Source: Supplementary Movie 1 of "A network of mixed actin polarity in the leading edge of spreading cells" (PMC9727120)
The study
The authors plate mouse embryonic fibroblasts (MEFs) on surfaces coated with galectin-8, an extracellular matrix protein that binds cell-surface glycans, and use cryo-electron tomography to examine how actin filaments are arranged at the edge of cells in the early stages of attachment and spreading.

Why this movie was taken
It is a live-cell view of how a cell behaves on this coating, to accompany the tomography of frozen cells. One MEF on a galectin-8 coated glass-bottom dish is filmed by label-free interference reflection microscopy with a 100x oil objective; no fluorescent marker is shown. Grey level reflects the distance between the lower cell surface and the glass, and close contact generally looks dark. Single panel. The printed clock runs from 07:00 to 33:05, read as minutes:seconds; over 314 frames this is about 5 s per frame, although the methods state 15 s. What the clock's zero marks is not stated; the methods say recording began 2–5 min after cells were added. Scale bar 10 µm.

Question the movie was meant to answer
How do the cell's outline, edge and contact with the surface change over time on galectin-8?

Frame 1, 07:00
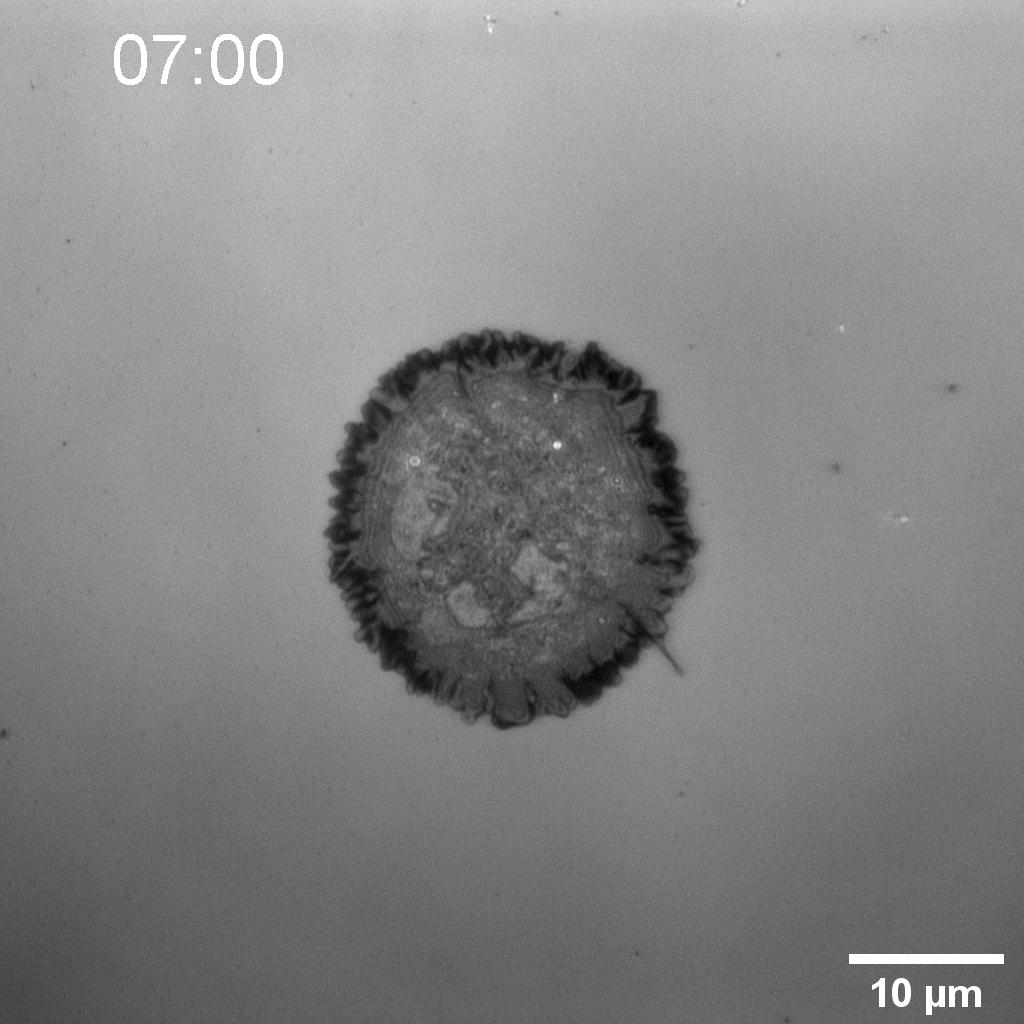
A fibroblast landing on galectin-8 grips the surface through its sugar coat: this lectin binds β-galactoside glycans on membrane glycoproteins, which in other work include integrins such as α3β1 and α6β1. Such binding can signal to actin through integrin-linked kinases and Rac. Arp2/3-branched actin then pushes the edge outward as a thin lamellipodium, parallel bundles form filopodia, and myosin II pulls the network back. The movie asks how edge advance and adhesion are coordinated when glycans provide the grip.

This cell is already attached and in early, isotropic spreading. It is nearly circular, about 24–26 µm across, with no front or rear. Its closest contact forms an almost continuous peripheral band, roughly 2–3 µm wide and dark in interference, whereas the centre is paler and mottled, so the membrane there probably sits farther from the glass. The band is scalloped into short radial lobes and folds, suggesting that many small actin-driven protrusions touch down independently, although buckled membrane could look similar. One thin straight process, probably a filopodium or retraction fibre, extends about 4 µm beyond the margin. The fine concentric lines just inside the band are probably interference fringes from the cell's sloping surface, rather than actin arcs.

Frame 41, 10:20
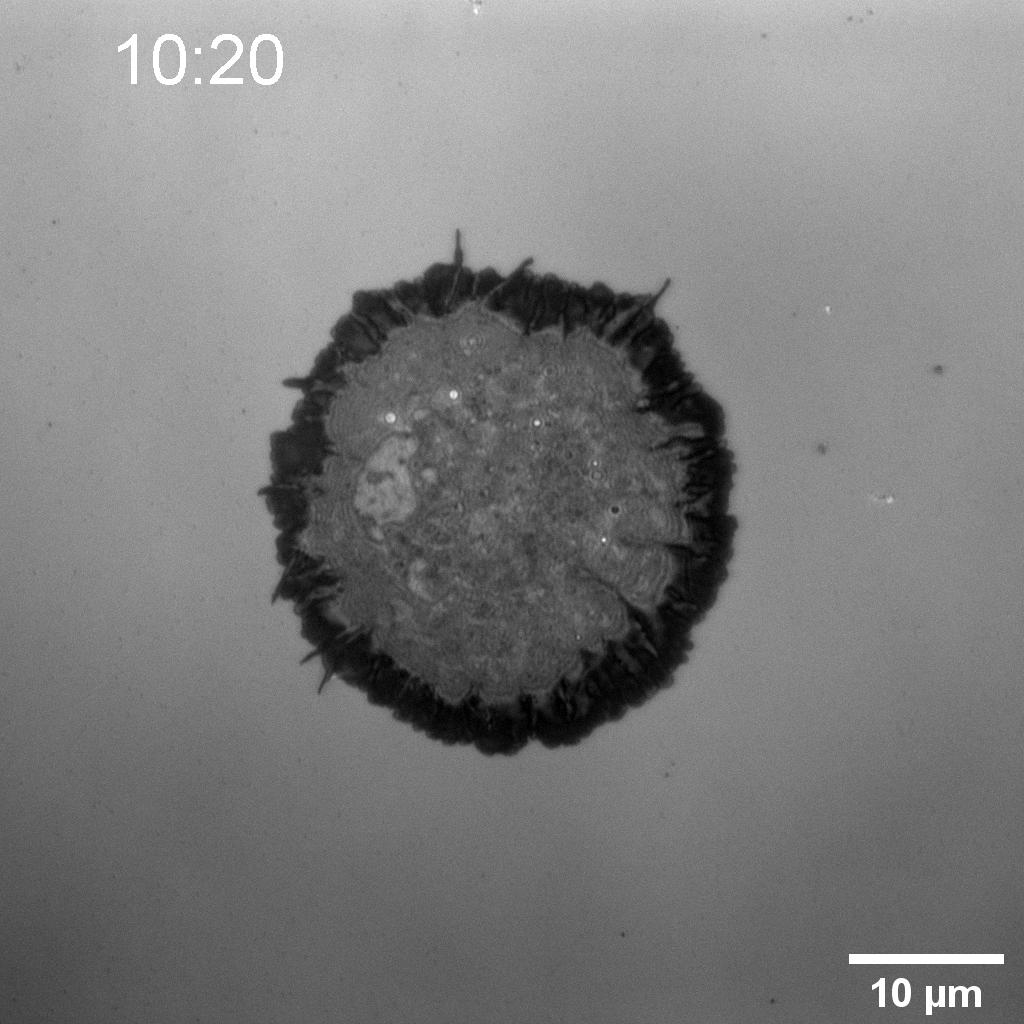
The fibroblast is spreading steadily and almost equally in all directions, as expected if Arp2/3-driven lamellipodial growth outpaces myosin pull-back. Its diameter rises from about 25 to 31 µm, so the edge advances close to 1 µm/min with no visible pause or collapse, and the footprint grows about 1.6-fold.

The dark rim broadens to about 3–4 µm and its lobes partly merge, so neighbouring protrusions are probably joining into a more continuous lamellipodium. Its inner border also moves outward: the rim travels with the edge, perhaps as older close contacts loosen, or as thicker cytoplasm advances behind a thin lamellipodium, whose upper surface can also affect the interference.

The advancing margin overtakes the original thin process, while new spikes appear late, mainly on the opposite half of the cell. Several run back through the rim, suggesting filopodial bundles rooted in the branched network. Most central pale patches shrink, possibly gaps beneath the cell closing, while one persists.

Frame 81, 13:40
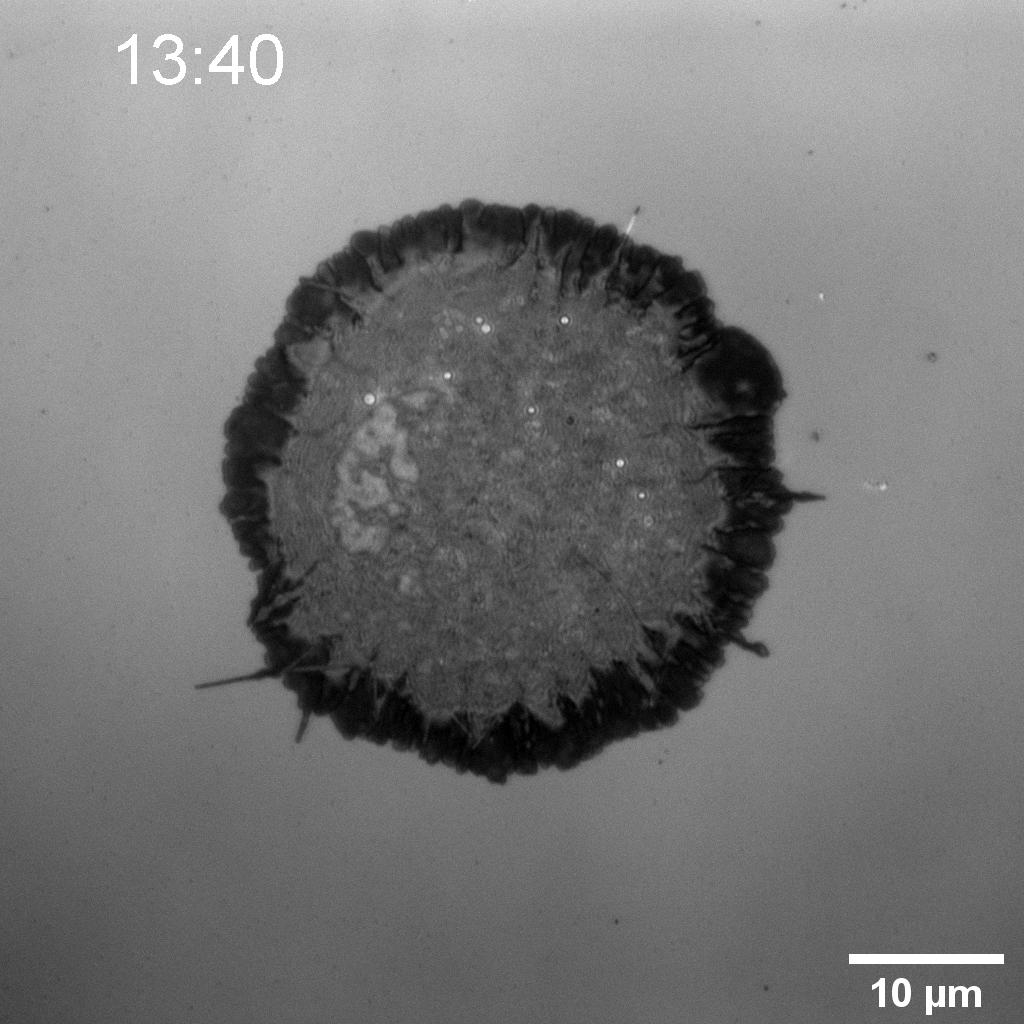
The fibroblast is still spreading almost equally in all directions, so protrusion continues to outpace retraction without establishing a front. Its diameter reaches about 36–38 µm, an edge speed near 0.9 µm/min, and its footprint grows about 1.4-fold. The dark rim stays 3–4 µm wide while both borders move outward, strengthening the idea of a travelling lamellipodial zone whose rear is continually converted into paler cell body, through loosening contact or thickening cytoplasm.

From about 12:00, one sector outruns its neighbours as a smooth, evenly dark lobe, eventually about 5 µm wide. This is probably a local burst of Arp2/3-driven growth, though an adherent bleb is possible.

The margin absorbs older spikes while new ones form elsewhere. A process that is bright for at least a minute, so probably held above the glass, darkens at its tip at 12:10 and along its whole free length by 12:20, then lengthens further: a filopodium settling onto the galectin-8 tip first. On the opposite flank another appears within 15 s from 12:25, dark outside a bright base, and a third, still bright along its shaft at 13:40, has a dark tip that may already touch. The persistent central pale patch enlarges and branches, so the gaps suggested earlier are not simply closing.

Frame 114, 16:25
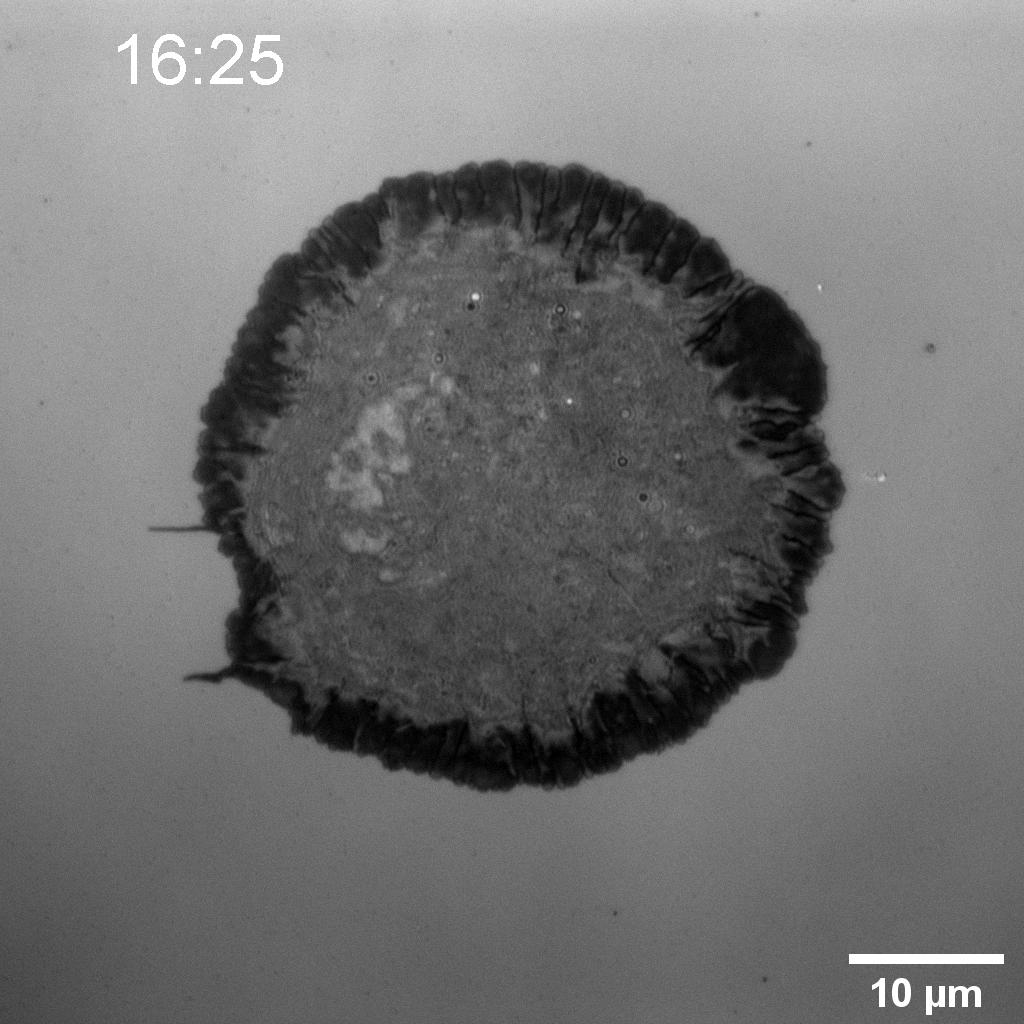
The fibroblast keeps spreading, but growth is becoming uneven, so protrusion is probably now regulated sector by sector. The flank carrying the smooth lobe advances about 3 µm (1.1–1.2 µm/min), while most of the other margin gains only 1.3–2.4 µm. The mean diameter reaches about 41 µm, and the footprint grows about 1.25-fold.

The lobe widens to roughly 7–8 µm and stays evenly dark for minutes without retracting. That favours sustained lamellipodial growth over the bleb suggested earlier, since blebs in other cells usually retract within a minute or two. Beside it, the rim thins and is cut by pale clefts around 14:35–15:00, yet this is the fastest sector, advancing 3.3–3.4 µm and drawing level with the lobe, which itself gains 2.6–3 µm. Contact there has probably loosened or the cytoplasm thickened, without stalling protrusion.

The bright process is dark outside the margin by about 13:50 and along its visible shaft by 14:10 before the margin overtakes it. Below the cleft sector, another bright process turns dark along its whole exposed length within 5 s, at 14:30. Such sudden changes support filopodia dropping onto galectin-8. On the opposite flank, a shallow notch marks lagging growth, and a new spike appears above it.

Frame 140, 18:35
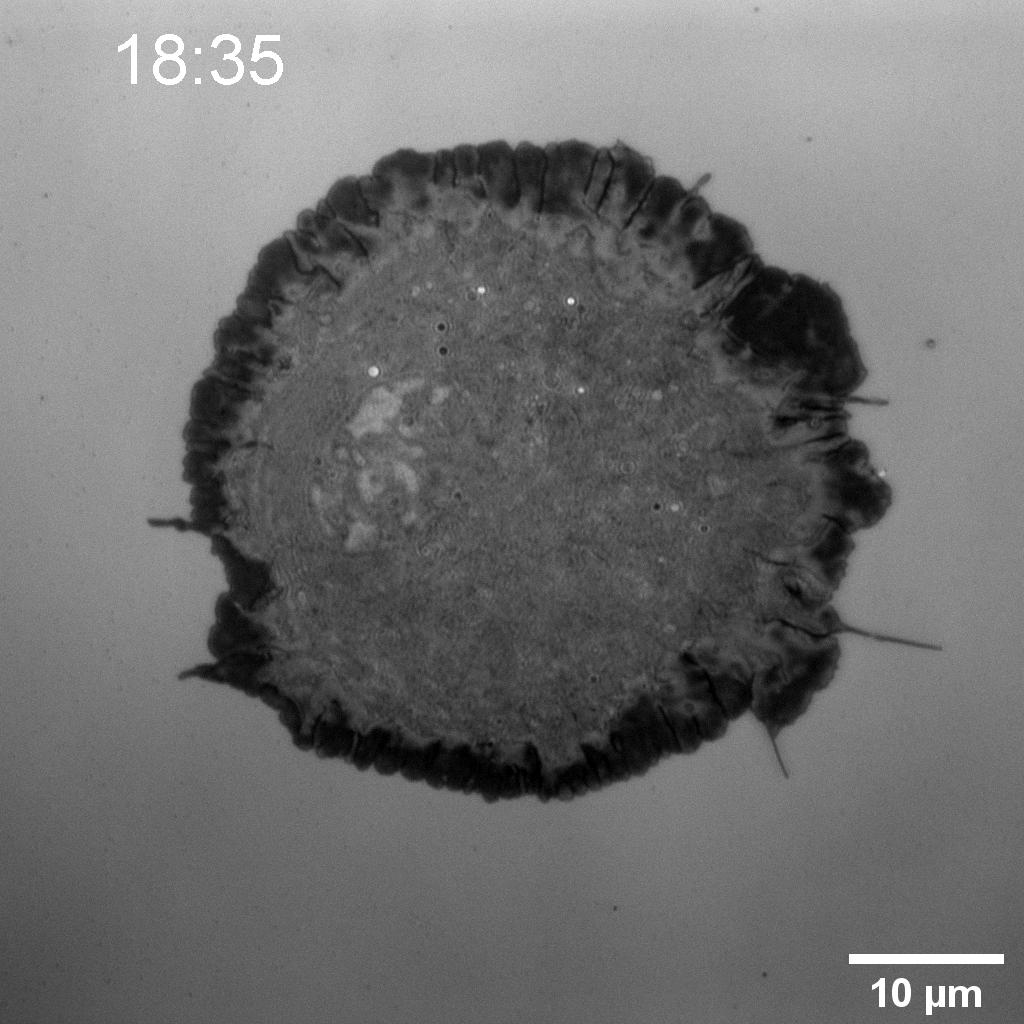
The fibroblast is moving from uniform spreading toward anisotropic, lobe-by-lobe growth, although it has no single front. The flank with the original smooth lobe and its neighbours gains about 2–3 µm (roughly 1–1.4 µm/min), fastest in the lobe beside the new long spikes, while the opposite and lower margins gain about 1 µm. Mean diameter reaches about 44 µm, and the footprint grows only 1.1- to 1.2-fold.

On the fast flank, the close-contact rim breaks into dark lobes separated by paler gaps. Protrusion there is probably becoming locally controlled, with Arp2/3-driven growth persisting in some sectors while contact loosens or cytoplasm thickens between them.

Straight spikes appear on this flank from about 17:25, one reaching nearly 7 µm. One appears at 17:20 as a faint blur, is bright at 17:25 and dark outside a pale base at 17:30, so it was probably already extended above the glass and dropped onto it. Its tip then holds still as the margin advances over its base, again suggesting a filopodium adhering before lamellipodial growth catches up. Across the cell, the notch persists between two spikes with stationary tips, so the lagging edge may be slung between anchored points. The central patch fragments further.

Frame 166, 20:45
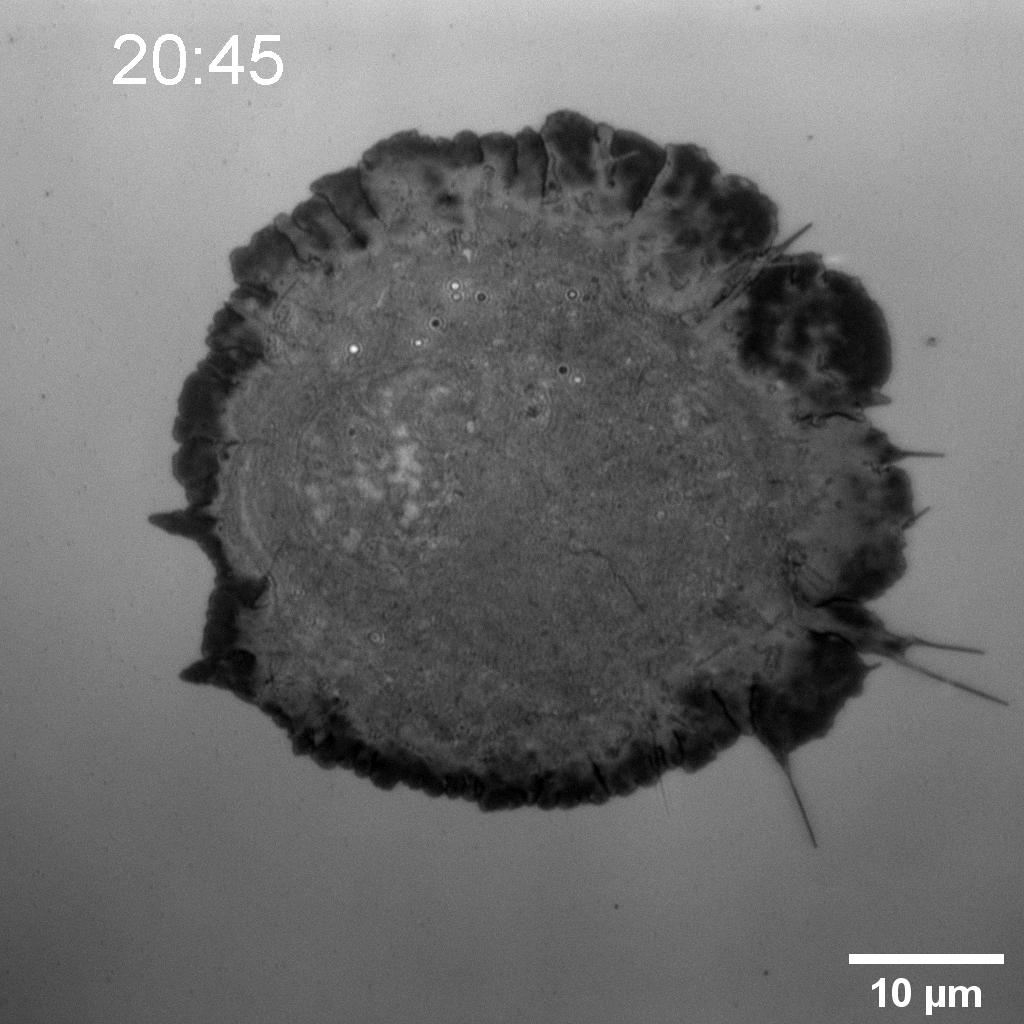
The fibroblast keeps spreading, but protrusion is increasingly concentrated in separate lobes. Mean diameter reaches about 47 µm and the footprint grows roughly 1.1-fold. Most fast-flank lobes advance about 2 µm (near 0.9 µm/min) and the upper flank 1–2 µm, whereas the lagging and lower margins gain about 1 µm or less.

The original smooth lobe rounds up between clefts and, from about 19:00, becomes mottled with pale patches while its outer edge stays dark and advances. The neighbouring sector pales almost to its tip without retracting. The membrane is probably lifting locally, or cytoplasm thickening, behind an Arp2/3-driven edge, so uniformly close contact seems unnecessary for continued protrusion.

The most abrupt change is beside the first long spike. A second one, faint and bright near its base from 18:50, turns dark along some 6 µm within 5 s at 19:10, and by 19:15 membrane between the two has advanced about 2.3 µm in 10 s. That is over ten times the usual edge speed here, so a filopodium grown free of the glass probably landed and its web zipped down, rather than new actin filling the gap. The web then creeps on at about 1.3 µm/min. The first tip stays fixed, and another spike lengthens 4–5 µm, mostly after 19:20; formin- or Ena/VASP-driven polymerization is likely. Across the cell, the spikes flanking the notch keep fixed tips while their bases broaden.

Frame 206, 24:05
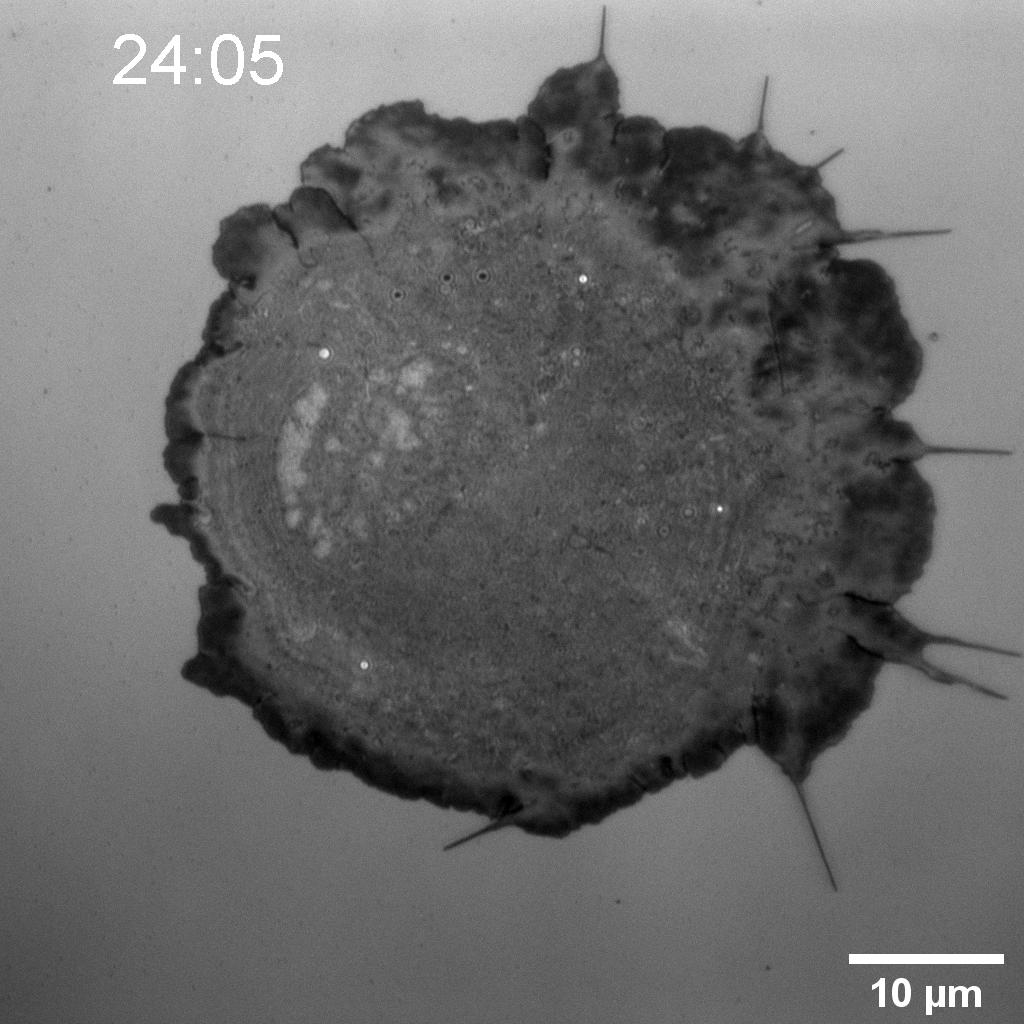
The fibroblast leaves its fast spreading phase: near 21:00 footprint growth falls from about 90 to 55–60 µm²/min, and mean edge speed from 0.6 to 0.4 µm/min, while separate lobes and new filopodia keep extending. In fibroblasts on fibronectin, spreading likewise passes from a fast phase to slower protrusion [PMC2581916]. Mean diameter reaches about 49–50 µm and the footprint grows roughly 1.1-fold. The fastest upper lobe gains about 3 µm, whereas the flank with the notch gains under 1 µm between its two still-fixed tips.

New spikes sprout from the upper lobes from about 21:20, and another on the slow lower margin. In the cleft above the original lobe, a process that is bright at its base with a dark tip becomes dark along its shaft, again suggesting a filopodium settling from tip to base. Others lengthen by 3–5 µm, so formins or Ena/VASP probably remain active.

The fast-flank sector that had paled almost to its tip darkens again by about 22:35, and mottled patches beside the cleft merge, then mottle again by 24:05. Close contact can therefore return behind the edge, so conversion to paler cell body is not the one-way process suggested earlier. The original lobe instead pales inward of its advancing rim. The fragmented central patch enlarges into a pale crescent, probably reflecting changed membrane height.

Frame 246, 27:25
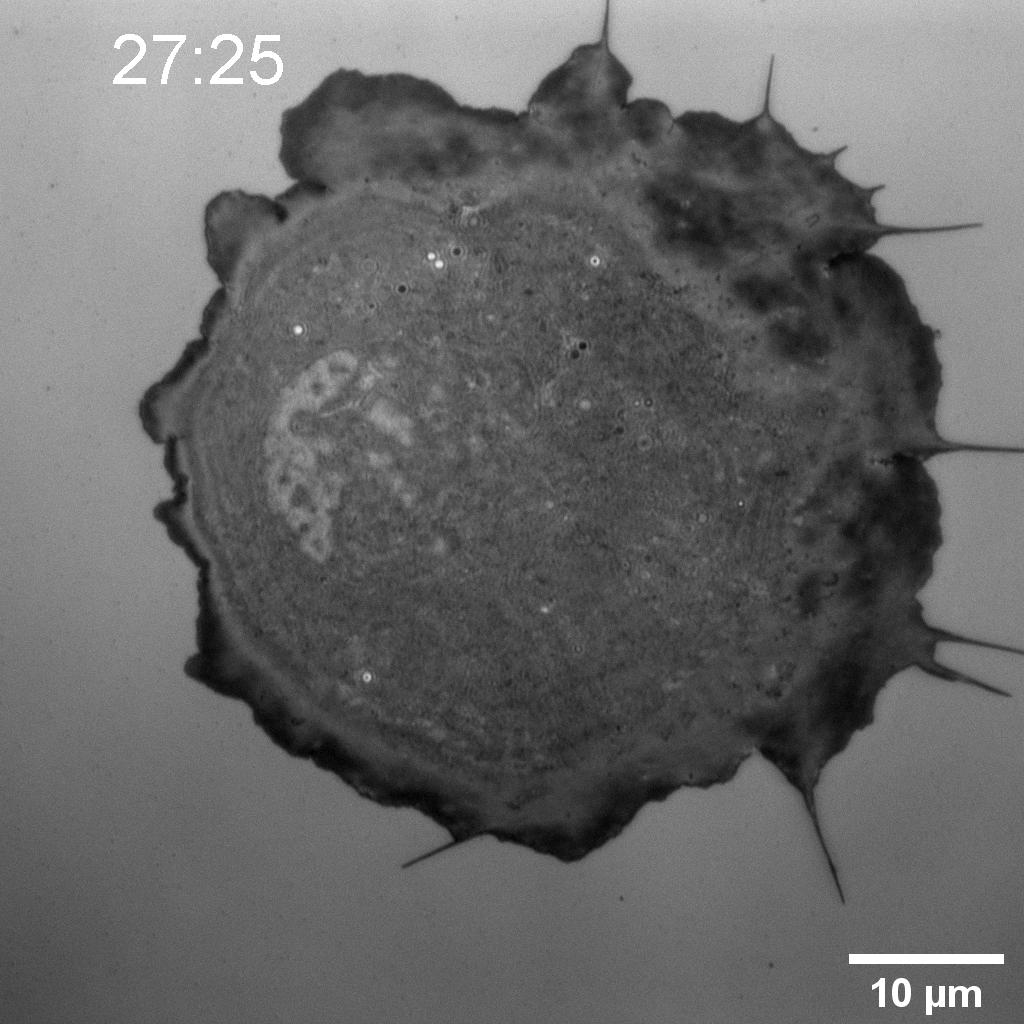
The fibroblast keeps spreading, but its lobes are now knitting into broader fronts while other sectors stall. Mean diameter reaches about 51 µm, and the footprint grows slightly under 1.1-fold. The upper flank leads: several lobes merge into one wide lamellipodium that advances 3–4 µm at its free corner. It pales inside while its edge stays dark, again showing Arp2/3-type growth without uniformly close contact.

On the fast flank, the margin fills the clefts between lobes but gains only about 1 µm or less at their tips, so growth there is redistributing sideways. Below the leading lobe, the edge stalls as the cell body catches up, thinning the rim to about 1 µm. Rim width therefore probably reflects protrusion against body advance. The notch remains slung between fixed tips.

The lower-margin filopodium lengthens outward by nearly 3 µm as membrane follows its base, while some others are shortened by the advancing margin. The pale central crescent breaks up, then re-forms larger with dark spots, so membrane height there fluctuates.

